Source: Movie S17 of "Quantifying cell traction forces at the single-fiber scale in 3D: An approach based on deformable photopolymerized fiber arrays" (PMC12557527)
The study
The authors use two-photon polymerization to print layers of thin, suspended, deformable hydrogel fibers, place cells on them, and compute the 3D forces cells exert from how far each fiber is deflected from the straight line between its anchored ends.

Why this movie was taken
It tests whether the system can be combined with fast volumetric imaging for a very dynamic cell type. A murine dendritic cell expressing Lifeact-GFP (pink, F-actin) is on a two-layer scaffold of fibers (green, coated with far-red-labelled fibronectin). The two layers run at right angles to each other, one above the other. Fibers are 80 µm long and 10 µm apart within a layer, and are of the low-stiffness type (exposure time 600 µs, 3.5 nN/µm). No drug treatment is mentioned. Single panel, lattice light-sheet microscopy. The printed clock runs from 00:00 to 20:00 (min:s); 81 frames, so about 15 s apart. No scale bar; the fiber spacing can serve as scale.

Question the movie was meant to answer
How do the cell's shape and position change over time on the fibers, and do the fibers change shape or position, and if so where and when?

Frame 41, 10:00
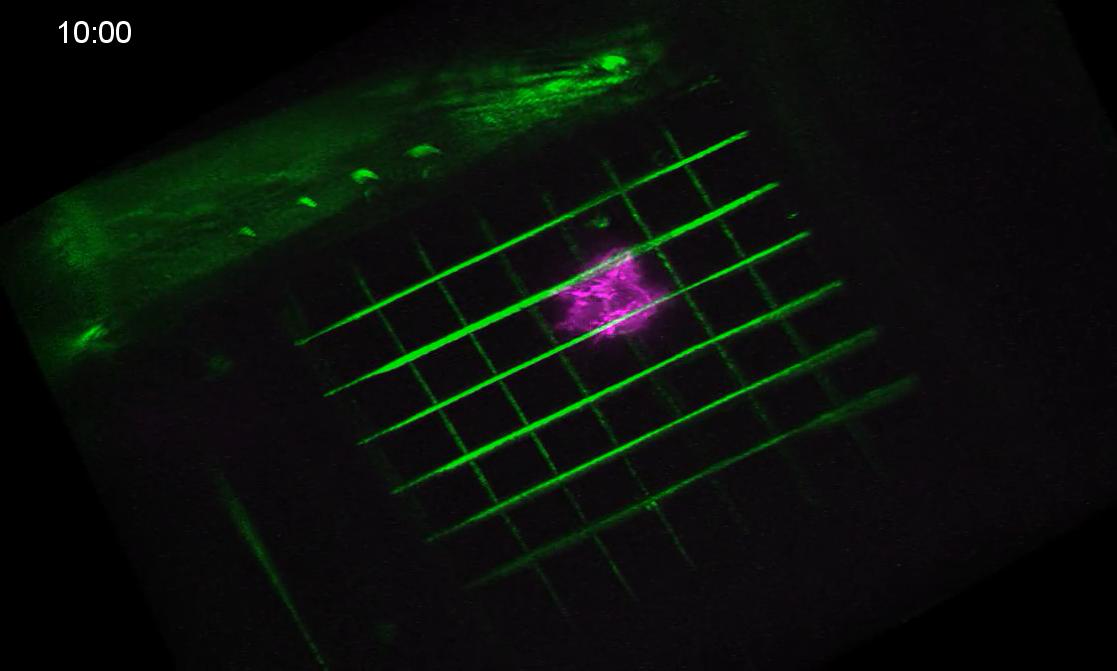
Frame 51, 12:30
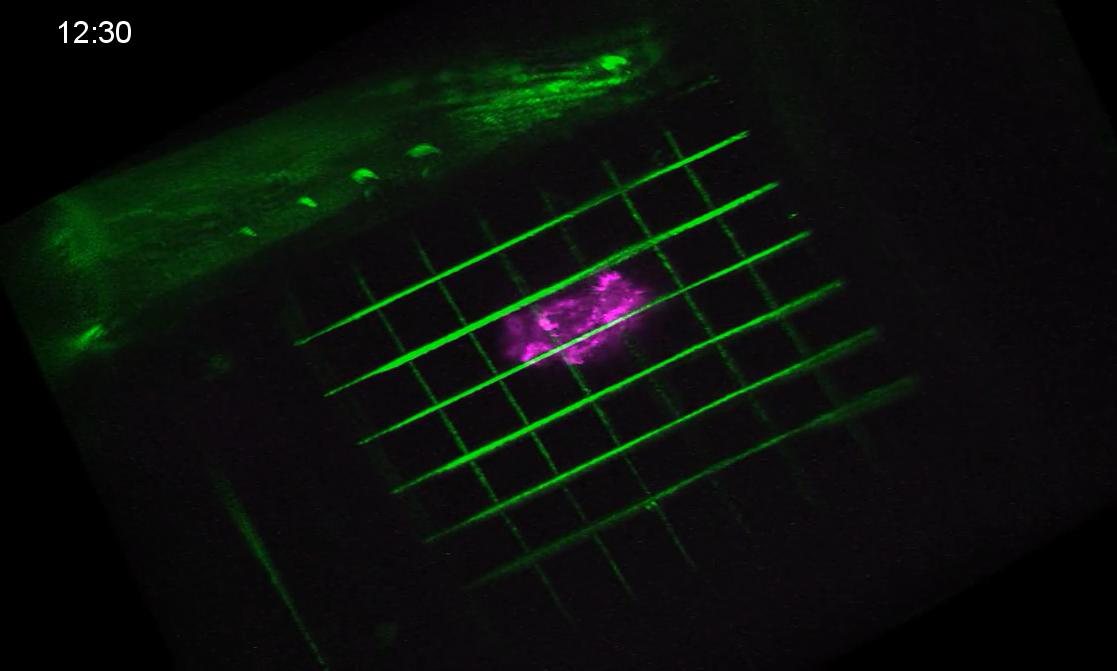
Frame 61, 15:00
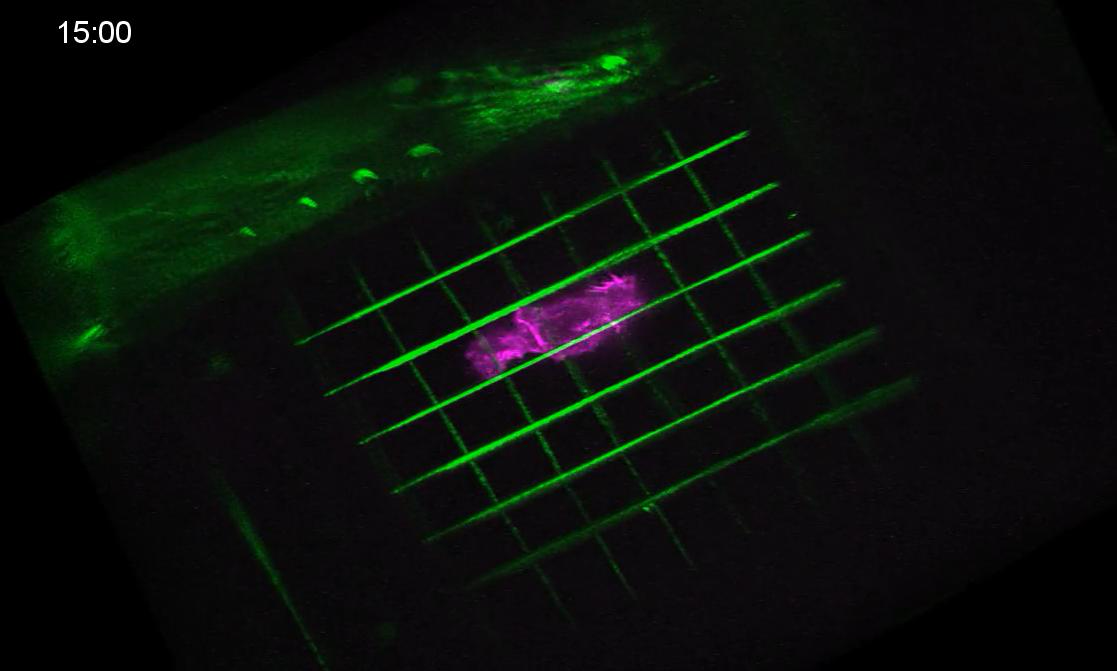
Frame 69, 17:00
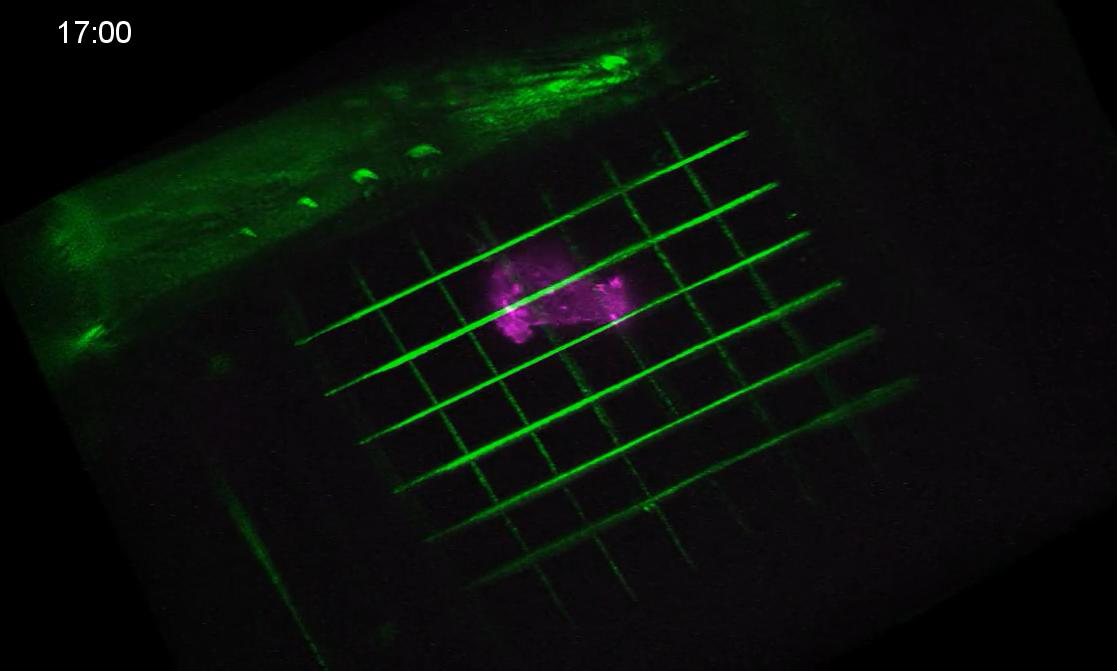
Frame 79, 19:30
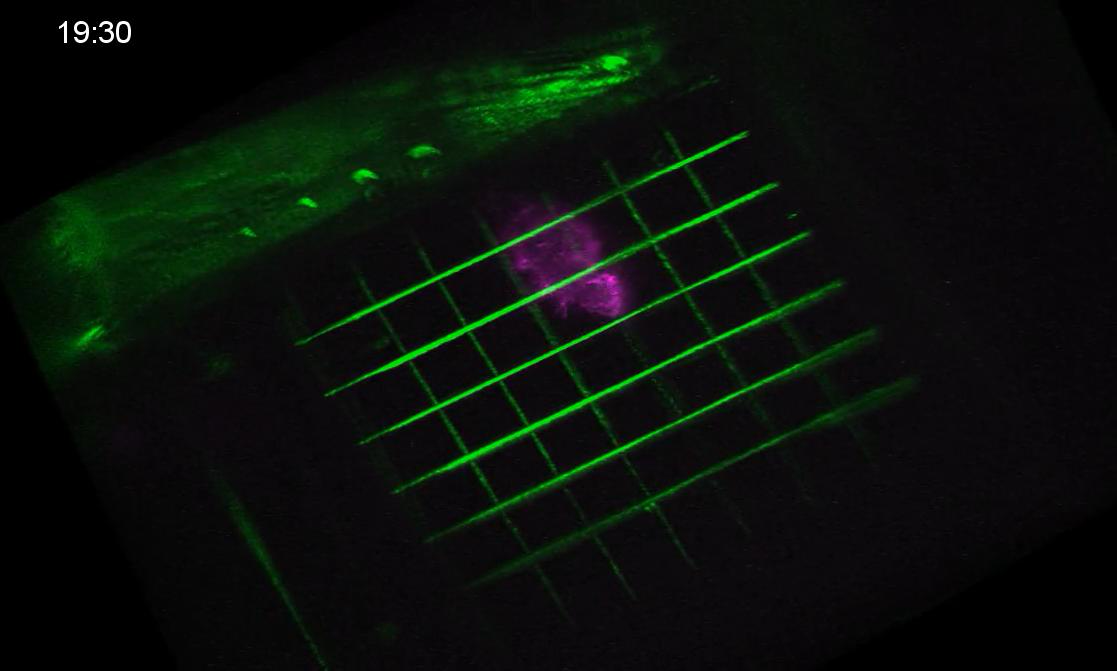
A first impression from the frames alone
A second Lifeact-positive object appears on the wall while the wall's fibronectin texture changes. Frames: from about 13:00 to 15:15 a faint Lifeact patch appears within the bright fibronectin on the wall. A fainter speck at the wall was visible near 09:30. Over the same period the wall's fibronectin seems to change from smooth streaks to a more lumpy, wavy edge. The notes mention neither. Inference: another Lifeact-GFP dendritic cell, or part of one, may be crossing the wall and tugging or rearranging its coating. That would be unmeasured remodelling of the ligand on a surface treated as passive. The tracked cell turns toward this wall from about 15:45, so attraction between cells is conceivable, but one coincidence in time is weak evidence.

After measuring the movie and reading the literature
A ripple runs ahead of a passing cell
In one movie, one passing immune cell (or part of one) moves along the scaffold wall while a temporary ripple in the wall's fluorescent pattern travels about 16 micrometres ahead of it, but whether the cell tugs the coating or merely bends the light could not be tested decisively.

The obvious test of the optical explanation failed, and the decisive ones need raw 3D data. If cells in this microscope bend light enough to shift the image behind them, the tracked cell should do so too; no ripple was found on the fibres at the matching distance. The cause therefore stays open.

What is seen is one event in one movie. A Lifeact object moves along the fibronectin-bright wall from about 12:45 to 16:45. It is not bleed-through, since the equally bright wall has almost no magenta before or after. Its pace, about 6 um/min, suits a dendritic cell, so a second cell or its rear is the natural reading. The 09:30 speck is probably a separate two-coloured particle, and another Lifeact object sat at far left from the start.

The wall pattern changes too, from about 10:00, before the bright patch. A shift of up to about 0.7 um sweeps leftward; neighbouring blocks lose similarity to the earlier wall in turn and then return to 0.97-0.99. In all 16 of 16 frames with a measurable patch the ripple peak is ahead of it, by 80-120 px in 12 of 16, median about 16 um. A spatial lead fits the two tracks much better than a pure delay (correlation about 0.59 against 0.22). Recovery is large but not shown to be complete: late residuals exceed earlier ones, mostly at the right end, where drift may be responsible.

Two readings survive. In the optical one (about 45%), a cell body in the inclined light path shifts the image of a stationary wall. The lead lies along the probable tilt axis, simulations show such displacements, and the wall is a crosslinked hydrogel expected to be too stiff to move so far. Against it stand the missing effect beside the tracked cell and the unknown heights and viewing direction. In the mechanical one (about 32%), the cell front tugs a loose fibronectin film that springs back, with the actin-rich rear following. Lasting remodelling, as first proposed, is unlikely (about 8%) but not excluded. Moving fluorescent material may add lumps (about 12%).

Attraction between cells cannot be judged from one movie; the tracked cell's first move towards the wall came before the bright patch.

Fig. 4 shows the tracked cell without wall or neighbour, Fig. 1 shows the walls only as anti-adhesive supports, and the text and supplement passages read mention no ripple. No other movie opened could show a repeat. A cell crossing in front of fixed beads would settle whether image shifts of this size can arise without force.

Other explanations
(1) Reversible tugging of a loose fibronectin film or strands by the cell front, with the patch as its actin-rich rear: about 0.32. For: the lead fits a cell about 16 um long; the paper describes uropod anchoring; the wall does carry fluorescent streaks although designed as non-adhesive (Fig. 1B); no optical ripple near the tracked cell. Against: no Lifeact seen where the ripple is; near-full recovery; no change under the patch. 
(2) Lasting remodelling as proposed: about 0.08. For: late residual 0.065 against 0.037-0.053 before. Against: late excess is greatest outside the ripple's main path, and block correlations return to 0.97-0.99. 
(3) Moving fluorescent debris or cell-borne green material: about 0.12 as main cause. For: green blobs move at the upper edge in frames 56-66 and the 09:30 particle has both colours. Against: existing streaks shift in pairs. 
(4) Bleed-through, global drift, focus or compression: about 0.03. 
(5) Attraction of the tracked cell: cannot tell, n=1. It moved 3.9 um wallward by frame 41, back to 2.0 by 53, then from 3.4 to 12.3 um in frames 63-77; the first move preceded the bright patch.

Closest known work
PMC5898703 (biobeam; opened), nearest: simulated sample-induced lensing, displacement and double images in light-sheet microscopy. Left as new: one apparent real-movie example, in which a ripple in a static surface travels ahead of a migrating cell; its optical cause is not proven. 
PMC6546827 (opened): dendritic-cell traction on 1 kPa gels; same ability to pull, but no displacement of a coating on a stiff wall. 
PMC6168557, PMC7747899 (search results only): shadow artefacts along light paths and dual-view remedies. 
PMC12557527 (source, opened): same movie, not reported.

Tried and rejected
Bleed-through: rejected. Global drift/focus as cause: rejected by local, travelling change and controls. Optical ripple beside the tracked cell: looked for and NOT found on fibres 0-3. The earlier version cited only fibres 0, 3 and 4 (p99 0.41-0.47 px); fibres 1 and 2 moved more (outside-cell p99 3.1 and 1.11 px), fibre 1 as a broad bow along its length, which shows the tracker can see motion but is not a ripple. Fibre-intensity shadowing: mixed, unusable. Hand-picked offset statistics: withdrawn for the unselected ones. Full recovery: not shown. One analysis failed because the full-field flow did not save, rerun on a smaller field. Literature searches for coating displacement or single-cell lensing gave no direct match.

